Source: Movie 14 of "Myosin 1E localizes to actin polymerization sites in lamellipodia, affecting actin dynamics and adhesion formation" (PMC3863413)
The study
The authors film cultured cells spreading and migrating on matrix-coated surfaces, and change Myosin 1E, a long-tailed, membrane-binding, single-headed motor, by expressing mutant forms, by siRNA knockdown or by a Myosin 1 inhibitor, to ask what it does in lamellipodia (thin, sheet-like cell edges).

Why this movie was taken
It is the siRNA knockdown test. Human endothelial cells (HUVEC) were transfected twice with siRNA. Left panel, labelled "Scrambled": control siRNA. Right panel, labelled "Myo1E Si": siRNA against Myosin 1E. Both express GFP-paxillin (green), a protein of cell–matrix adhesions, so the green signal reports where paxillin is concentrated; it also gives a diffuse background. Each panel shows a cropped lamellipodial region. The printed clock runs from 0 to 297 sec over 100 frames, about 3 s apart; the published legend instead says every 3 min, so the true interval is uncertain. Scale bar 2 µm.

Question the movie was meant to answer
Does lowering Myosin 1E alter paxillin-containing adhesions (their shape, number or persistence) or the behaviour of the cell edge, compared with control siRNA?

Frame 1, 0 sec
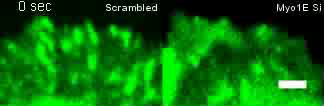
Each panel shows the front of an endothelial cell, where a lamellipodium is built by Arp2/3-driven branched actin assembly against the membrane; a single frame cannot show whether it is advancing or withdrawing. Known from other work: integrins just behind that edge bind matrix and recruit paxillin into small nascent adhesions. Some dissolve within a minute or so (PMC7746844), while others couple to rearward-flowing actin, come under actomyosin tension and elongate along the pull. Paxillin is a scaffold for kinases and Rac/Cdc42 regulators, so adhesions both anchor the edge and signal back to it. Myosin 1E, which binds membrane through its tail and actin through its motor, could plausibly link the two or carry components to the edge. The knockdown asks whether adhesions still form, mature and turn over without normal levels of it.

At the start, the control cell already holds many separate paxillin-rich adhesions, several elongated roughly toward the edge, both near the margin and a few micrometres behind it, which suggests maturation under load. In the knockdown cell, paxillin lies more in a diffuse band along and behind the margin, with fewer, rounder spots and a large bright mass at one side, perhaps thicker cytoplasm or clustered adhesion. Heavy compression blurs small adhesions, and one frame cannot show turnover, so this difference is only a starting point.

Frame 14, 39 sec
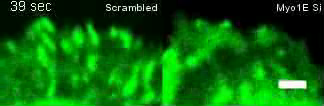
The control cell is holding its adhesions almost in place: nearly every elongated paxillin plaque, at the margin and behind it, keeps its orientation and shifts rearward by only about 0.1 µm, and the edge draws back about as little. Integrin-matrix bonds are probably resisting actin's rearward pull while paxillin molecules exchange within each plaque, which this reporter cannot show.

In the knockdown cell, paxillin is redistributing gradually. The diffuse signal between the margin and the oblique band fades, leaving small spots at the edge more distinct, while the band's inner end shifts about 0.2 µm, roughly sideways and rearward. This could be thinning of the lamellipodium, loss of weakly bound paxillin, or a ruffle or fold being carried back by actin flow; sliding adhesions are less certain. The edge does not advance; its spots sit about 0.2 µm farther back, which may be the start of retraction or a little drift.

Thirty-nine seconds is short for mature adhesion turnover, so persistence cannot yet be compared. At the legend's interval the same frames would span about 39 minutes, still within the 20–90 minute lifetimes reported for focal adhesions in other cells (PMC6639384).

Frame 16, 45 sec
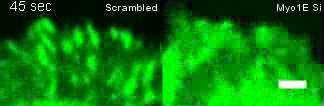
Neither cell visibly remodels its adhesions or moves its edge over these six seconds. In the control cell, the elongated paxillin plaques keep their positions and orientations, as expected if integrin-matrix bonds continue to hold against actin's rearward pull.

The knockdown cell's GFP-paxillin signal rises nearly everywhere at once: lamellipodium, interior and large bright masses, and the cell-free area beyond the edge lightens too. Paxillin recruitment would instead brighten individual adhesions, and new synthesis or a wave of adhesion assembly could not lift the empty background, so this is most likely a change in exposure, display scaling or focus. The margin spots and oblique band stay in place but lose contrast, so their fading outlines are not evidence of disassembly. A small spot behind the margin also becomes indistinct, but turnover cannot be separated from this blurring.

The diffuse fading I earlier attributed to thinning or paxillin loss may likewise have been partly a brightness drift.

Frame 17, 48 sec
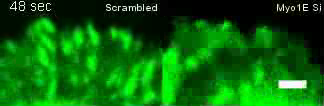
Neither cell visibly changes its adhesions or edge in this interval. The knockdown cell's GFP-paxillin signal drops in the lamellipodium, the interior and the cell-free area together, undoing the previous rise. Adhesion disassembly or paxillin release would dim individual plaques and could not darken empty background, so the rise and fall are best read as a brief brightness or focus fluctuation. The control cell's plaques hold their places throughout.

With the haze gone, the knockdown cell still has paxillin-rich spots at its margin, a spot at the inner end of the oblique band and a small elongated focus farther back. The last is probably the spot that had become indistinct, which would mean its integrin-bound scaffold persisted rather than turned over. Low Myosin 1E therefore has not prevented paxillin from concentrating locally, although residual protein may remain. The lamellipodium between these foci looks dim again, consistent with sparse adhesions or thin cytoplasm, but blocky compression could hide small nascent ones.

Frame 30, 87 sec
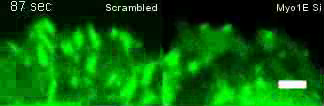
The knockdown cell is beginning to draw its edge back, keeping its few paxillin foci while the band linking them thins. The spot at the band's inner end becomes rounder and stands apart from it, and the two margin spots remain compact. These scaffolds therefore persist through this interval, probably by integrin-matrix attachment, while more diffuse paxillin disperses or the cytoplasm between them thins; sharper rendering of the image could contribute. None elongates into a plaque like the control cell's, consistent with weaker maturation, though one cell cannot establish that.

The inner spot, margin spots and the isolated spot near the other lobe's edge all shift gradually, roughly 0.2–0.4 µm rearward and sideways. The boundary of the bright cell body hardly moves meanwhile, which favours slight edge retraction over sample drift, and the shared movement weakens my earlier suggestion of a fold carried by actin flow. The elongated focus farther back dims and shortens toward the cell body, possibly beginning to disassemble, but it borders bright, blocky cytoplasm.

The control cell's plaques shift rearward only about 0.1–0.2 µm, so rapid turnover is visible in neither cell. Its signal lifts for one frame at 84 sec together with the cell-free area, so that is a brightness fluctuation rather than paxillin recruitment.

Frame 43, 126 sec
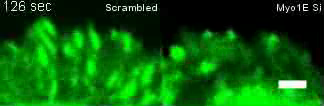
The knockdown cell is pulling this edge back, and its paxillin foci travel rather than stay anchored. The two margin spots move steadily rearward with the edge by about 0.5 µm. The inner spot travels faster, roughly 0.9 µm sideways along the oblique band, stretching along it before becoming more compact. At the outer flank, the bright mass rounds up and shifts inward as its rearward extension dims and cell-free space opens beside it.

These unequal movements, with the cell-body boundary shifting only about 0.2 µm, argue against sample drift as the main cause, and against firm anchorage of these foci. Probably actomyosin tension is exceeding the grip of the integrin-matrix bonds, so adhesions slide, or assemble at one end and dissolve at the other; known in other cells, sliding often accompanies retraction. A collapsing membrane fold could also explain the rounding mass.

The control front is also withdrawing, but far more slowly: most plaques slip rearward 0.1–0.2 µm, stay elongated, and keep step with an edge that has receded a few tenths of a micrometre since the start. Focal adhesions in other spreading cells have been seen to slide at a similar 0.15 µm/min (PMC2535565), so this fits stronger matrix coupling under load, though one cell per condition cannot show that losing Myosin 1E causes the difference.

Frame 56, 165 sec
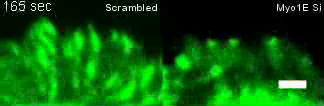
The knockdown cell's edge is still retracting, and its paxillin foci move with it at about 1 µm/min on the printed clock. The round mass at the outer flank and the inner spot each travel about 0.7 µm rearward and inward. The margin spots retreat 0.5–0.7 µm, and the other lobe's spot 0.2–0.3 µm. The inner spot no longer clearly outpaces the rest; it turns oblique, then rounds up as its trailing extension disappears.

This gradual convergence toward the cell body fits continuing actomyosin pull on weakly gripping or remodelling adhesions. Rounding suggests that paxillin leaves the rear faster than it is added in front, though a folding membrane could also explain the mass. The more similar movements leave some room for drift, but the lobe's smaller shift and a cell-body boundary that moves only about 0.2 µm favour local retraction.

The control cell's plaques near the edge stay elongated and slip back by about 0.1 µm with their slowly receding margin. Some farther back dim slightly, perhaps early turnover. Low Myosin 1E thus accompanies foci that persist but move several times faster than control adhesions here, but a cause cannot be assigned from one cell.

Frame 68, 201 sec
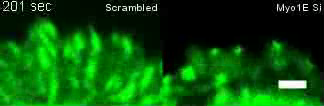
The knockdown cell keeps pulling its edge back, and its paxillin foci still travel inward without dispersing. The outer mass moves about 0.9 µm and the inner spot about 0.7–0.8 µm, roughly 1.2–1.5 µm/min on the printed clock. The margin spots retreat about 0.6 µm and keep nearly the same amount of paxillin signal, so they are being carried rather than dissolving. The other lobe's spot moves only about 0.4 µm. The inner spot lengthens rearward and comes to join the bright cytoplasm of the cell body, as if drawn toward it.

These unequal speeds still point to contractile pull on poorly anchored adhesions or folding membrane. The far flank and the cell-body boundary shift in much the same direction, but the boundary by only about 0.2 µm, so whole-cell displacement or sample drift can account for a minority of the movement and the speeds overstate sliding on the matrix only somewhat.

The control cell's elongated plaques slip rearward by 0.2 µm or less, consistent with firmer integrin-matrix coupling. One small focus at its margin is fading while neighbours stay bright, probably local disassembly. The contrast between the cells lies in adhesion shape and anchorage more than in lifetime.

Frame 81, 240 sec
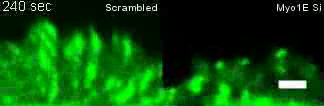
The knockdown cell is now withdrawing more of its front together, with paxillin foci still carried inward. The outer mass and both margin spots move about 1 µm (roughly 1.5 µm/min on the printed clock), the inner spot about 0.7 µm as it merges further with the bright cell body. The other lobe's spot speeds up to about 0.6 µm. The cell-body boundary shifts only about 0.3 µm, so the strip between it and the margin narrows: retraction is spreading to that lobe, and whole-cell displacement or drift can supply only part of the movement.

The outer mass, previously round, lengthens obliquely along the new cell margin rather than along its path. An adhesion sliding under traction would more likely stretch along the pull, so this favours a folding or thickening edge. Behind the lobe's spot, a second focus becomes distinct, perhaps local paxillin recruitment or an existing adhesion left clearer by thinning cytoplasm. One margin spot flattens and dims.

The control cell's main plaques stay elongated and slip back by about 0.1 µm or less, with only slight further fading of small foci near its edge, so its adhesions still grip far better than the knockdown cell's.

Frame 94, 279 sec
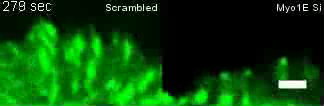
The knockdown cell is still withdrawing this front at an unchanged pace, so the retraction looks like a sustained pull rather than a brief collapse. The outer mass moves about 1 µm and both margin spots about 0.8–0.9 µm (1.2–1.5 µm/min on the printed clock), with the inner spot sinking into the cell body. The faint lamellipodial fringe outside the mass retreats too, so membrane and paxillin foci travel together. The other lobe's spot lags slightly at roughly 0.65 µm, and its neighbour behind blurs into a streak trailing rearward from it. That could be an adhesion stretching along the pull, or a retraction fibre or fold. The first margin spot broadens and dims and the second loses about a fifth of its signal, perhaps as paxillin leaves them.

The cell-body boundary now moves about 0.5 µm in the same direction, so some whole-cell displacement or drift is likely, though the faster margin argues against drift alone. The mass is reaching the crop edge, so its shape no longer helps separate fold from adhesion.

The control cell's main plaques stay elongated and slip back by no more than about 0.2 µm; a few narrow or fade, probably slow remodelling.

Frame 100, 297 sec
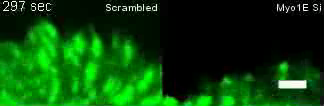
The knockdown cell is still withdrawing its front as the movie ends, and the second margin focus is losing paxillin as it goes. The outer mass and both margin spots move another 0.3–0.4 µm rearward in 18 s, about 1–1.3 µm/min on the printed clock. The first spot becomes small and angular, and the second fades to a faint patch, while the outer mass stays bright, so a general drop in signal is unlikely. Probably scaffold leaves the second focus as its matrix links fail, though loss of focus or compression could contribute.

The other lobe's spot stays bright and now keeps pace, so this interval alone cannot exclude drift. Over the movie, though, the distance from the margin to the bright cell body shrank from about 4.2 µm to about 2.5 µm by 240 sec, which rigid drift could not do.

The control cell's main plaques remain elongated and slip back by about 0.1 µm or less. Over the whole movie they slide rearward 0.5–0.9 µm with a slowly retracting edge, while the knockdown cell's sparse, rounder foci are carried inward several times farther with a fast-retreating edge. This fits a role for Myosin 1E in adhesion maturation or anchorage, but one cell per condition cannot establish it or exclude indirect effects of retraction.

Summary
At a cell front, actin polymerisation pushes the membrane while integrin-matrix adhesions, built on scaffolds such as paxillin, resist rearward actin flow and actomyosin pull. The balance decides whether the edge holds or withdraws. Both fronts withdraw here, at very different speeds; the published legend also calls both lamellipodia contracting. In the control cell, main paxillin plaques stay elongated from 0 to 297 sec and slide rearward only 0.5–0.9 µm (0.1–0.2 µm/min), with an edge that recedes roughly as far, somewhat more at one shoulder. Plaques at its two sides shift toward each other, which fits contraction better than drift. In the knockdown cell, paxillin begins largely in a diffuse band with few spots. By 48–126 sec the band has thinned and compact foci stand out. Slight rearward movement is measurable by 39 sec, clear retraction by 126 sec, and withdrawal speeds up to about 1.2–1.5 µm/min and continues to the end. Foci at the margin travel 4–5 µm, rearward and sideways; the neighbouring lobe's focus travels about 3 µm. The margin closes on the bright cell body, from about 4.2 to 2.5 µm by 240 sec, so drift may contribute but cannot explain the retraction. Contraction outweighing weak anchorage is the likely explanation. If the legend's interval is right, everything ran about sixty-fold slower; the printed clock seems likelier, because it puts the control plaques near the 0.15 µm/min reported for sliding adhesions in other spreading cells (PMC2535565).

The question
Partly. The knockdown cell differs from control in adhesion shape and number: its paxillin foci are fewer and rounder at 0, 48 and 126 sec, whereas control plaques are numerous and elongated throughout. Its edge also behaves differently, retreating 4–5 µm by 297 sec while most of the control edge recedes about 1 µm or less. Persistence is less clear. Several knockdown foci last through most of the movie but move and sometimes dim, so the data do not show faster turnover. In the paper's Myosin 1 inhibitor movie, the treated cell also holds mostly rounder paxillin foci than its control, with much less edge retraction, which suggests that roundness is not simply a result of fast withdrawal. The pattern fits a role for Myosin 1E in adhesion maturation or anchorage. One cell per condition, an uncertain interval and no view of knockdown level prevent a causal answer.

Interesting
First, the knockdown cell's paxillin resolves from a diffuse band into compact foci before most of the retraction (0–126 sec). Lamellipodial thinning or failing protrusion might precede withdrawal. Confidence is low to moderate, because brightness fluctuates, compression is heavy and the edge is already creeping back; co-imaging a membrane marker and actin would separate thinning from paxillin loss.

Second, margin foci stay recognisable while carried several micrometres with the edge, several times faster than the control plaques slide. They could be sliding adhesions or paxillin trapped in folded membrane. Movement toward the cell body is fairly certain, but its mechanism is not. TIRF with labelled integrin, fiducial beads and traction-force imaging would test it, and blocking myosin II would show whether contraction drives it.

Third, in the control cell, a small focus near the edge fades gradually from about 120 sec, losing roughly 40% of its brightness by the end, while neighbouring plaques persist and slide back at much the same rate. Adhesions a micrometre or so apart may therefore differ in load or composition. Confidence is low to moderate; photobleaching recovery of paxillin alongside a tension sensor could test it.

